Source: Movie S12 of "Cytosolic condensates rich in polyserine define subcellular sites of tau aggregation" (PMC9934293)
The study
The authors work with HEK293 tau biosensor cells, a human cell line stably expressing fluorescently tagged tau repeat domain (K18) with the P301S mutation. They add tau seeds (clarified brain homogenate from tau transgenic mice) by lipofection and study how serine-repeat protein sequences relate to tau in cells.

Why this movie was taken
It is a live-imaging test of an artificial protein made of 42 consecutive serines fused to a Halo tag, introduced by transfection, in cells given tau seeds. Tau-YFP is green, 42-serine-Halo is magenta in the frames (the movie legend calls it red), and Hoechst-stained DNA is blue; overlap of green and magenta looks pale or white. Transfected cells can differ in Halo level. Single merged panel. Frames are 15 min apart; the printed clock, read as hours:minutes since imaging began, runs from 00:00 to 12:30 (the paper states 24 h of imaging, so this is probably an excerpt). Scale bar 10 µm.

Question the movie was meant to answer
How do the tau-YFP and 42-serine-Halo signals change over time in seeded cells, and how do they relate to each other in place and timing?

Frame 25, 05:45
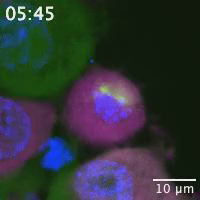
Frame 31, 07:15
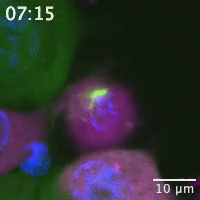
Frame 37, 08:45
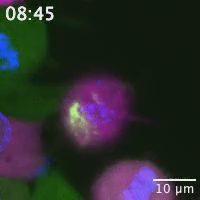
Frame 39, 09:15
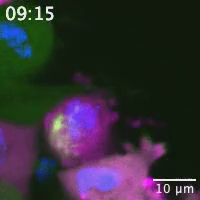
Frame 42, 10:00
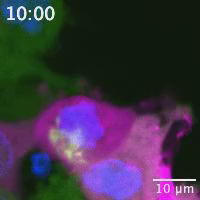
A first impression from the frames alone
The white core may report Hoechst signal or DNA rather than polyserine. Seen: the tau-only rim is displayed as lime, so turning lime into white needs mainly extra blue-channel signal. The pale zone lies on the nucleus-facing side at 04:45-05:15, opposite the small pink Halo tip. At 10:45 the wedge is cyan-white and fades into the nucleus, while the part outside the nuclear outline stays lime. Established: Hoechst-type dyes such as DAPI can fluoresce on amyloid, and magenta also contributes blue to a merge. Inference: the white zone could be fibres overlapping chromatin, fibres inside the nucleus, or Hoechst bound to amyloid. My earlier notes read it as polyserine spreading through the core and later rejoining it, which may be wrong. This matters because it decides whether polyserine stays with mature tau or only marks where conversion starts.

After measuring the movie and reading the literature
White tau core: polyserine early, nuclear stain late
In one filmed cell, the early white centre of the tau clump does contain extra polyserine, but the later white wedge differs from its lime surroundings mainly because it lies over or inside the DNA-stained nucleus, so its whiteness cannot tell us whether polyserine is concentrated there.

The question is whether the white heart of this cell's tau inclusion shows polyserine or only DNA dye. The decisive tests (raw channels, z-stack, no-Hoechst cells) are not available. What follows rests on one cell in a saturated merge, and a recheck made me withdraw part of my first answer.

Early (04:30-05:30), polyserine is in the core. Estimated Halo is higher in white than in lime and cytoplasm in 5 of 5 frames, whichever of four values is assumed for green leaking into red. At equal bright green, white still carries 27-45 more red. The reader's placing of this zone on the nuclear side cannot be tested well: its share inside the nucleus changes from 0.01 to 0.95 with how the outline is fitted. Its apparent extra blue is mostly what Halo-rich tau away from DNA gives in S11 (48).

Late (10:45-12:30), the reader is largely right. Tau inside an extrapolated nuclear outline has blue excess 66-91; tau outside has 3-7, in 7 of 7 frames, split by position rather than colour. White lies inside, most lime outside, though in 2 of 7 frames the outline is too uncertain to exclude lime. At equal green, red in white is not higher than in lime except in the brightest bin, and is lower in dimmer ones. So blue makes the difference, and late polyserine enrichment is undecided: above nucleoplasm, not reliably above cytoplasm or lime.

The blue is probably nuclear Hoechst. Dye on amyloid, or tau-CFP (present in these cells), should also mark fibres outside the nucleus, which are at cytoplasmic level here; S9 and S10 tau far from nuclei is near zero. S6 goes the other way, with about 40 throughout its tau, cause unresolved. I therefore exclude these causes for this wedge only as likely, not generally.

Where the wedge sits is untested. Low blue along the outline in four late frames fits a nuclear notch as well as tau inside the nucleus. The cell rounds with condensed chromatin from about 05:45 and a compact nucleus is back by about 10:00, so enclosure during nuclear re-formation is possible but inferred.

The biology is in print: the source shows 42-serine in cytoplasmic and nuclear tau aggregates with separate channels, and PMC12934672 describes cytoplasmic aggregate, mitosis, then nuclear aggregate. Fig. 5E stops at 05:15. What is left is a caution: in this movie, late white is not evidence that polyserine rejoins or stays concentrated in mature tau.

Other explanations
1. Hoechst bound to tau amyloid: 0.06 as the main late cause. Needs a no-Hoechst or no-Halo control, not available. For: S6 tau has blue excess of about 40 at all distances from nuclei, cause unknown; PMC5021751 concerns Hoechst 33342 and amyloid-beta. Against: late tau outside the nucleus 3-7 in 7 of 7 frames; S9 and S10 fall to about 0 away from nuclei. A dye binding only one fibre type is not excluded.
2. Tau-CFP bleed-through: 0.05 for the late wedge. The cells carry tau-CFP and it could explain S6. Against: late lime tau lacks blue.
3. DNA signal with NO late polyserine enrichment (the reader's late reading): 0.4. The matched-green comparison favours it; the brightest bin and the contrast with nucleoplasm go the other way. Early, 0.05.
4. Polyserine alone makes the late white: 0.05; matched-green Halo is mostly lower in white than lime.
5. Colour arithmetic or codec bias: likely explains most of the early blue excess (S11 gives 48); cannot alone explain the late inside/outside step.
6. Tau above, below or in a nuclear notch rather than inside the nucleus: 0.5; the low blue at the outline in 4 frames supports a notch.

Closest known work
PMC9934293 (source; passages and Figs 2, 3, 5 opened): nearest. Same construct; already shows with separate channels that 42-serine enriches in cytoplasmic and nuclear tau aggregates. Differs: fixed cells; does not analyse this movie's colour.
PMC12934672 (passages opened): in about 20% of biosensor cells that form nuclear tau aggregates, a cytoplasmic aggregate, then mitosis, then a nuclear aggregate. Same order as here, if the wedge is nuclear. 42-serine-Halo not described in the passages read.
PMC12926022 (passages opened): polyserine binds tau and decorates fibres in vitro.
PMC5021751 (passages opened): Hoechst 33342 and amyloid-beta, in silico and in vitro; not tau in cells.
PMC6392149 (abstract only): Hoechst photoconversion.
Left as new: only a caution on reading white in this movie.

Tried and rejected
- My first claim that Halo is raised in the late wedge over lime: withdrawn after blue-leak correction and green matching.
- My first claim that half to three quarters of early white lies in the nucleus: withdrawn as robust; it changes with edge gap (0.01-0.95).
- First white/lime mask included nuclear pixels; replaced.
- Convex-hull outline cut across the nucleus under tau; replaced by an ellipse. A RANSAC version gave no output.
- Early blue excess as proof of Hoechst: dropped (S11 gives 48).
- Chromatin displacement: unreadable, blue saturates.
- CFP slope in green cytoplasm: inconsistent, unused.
- S3 opened, not analysed.

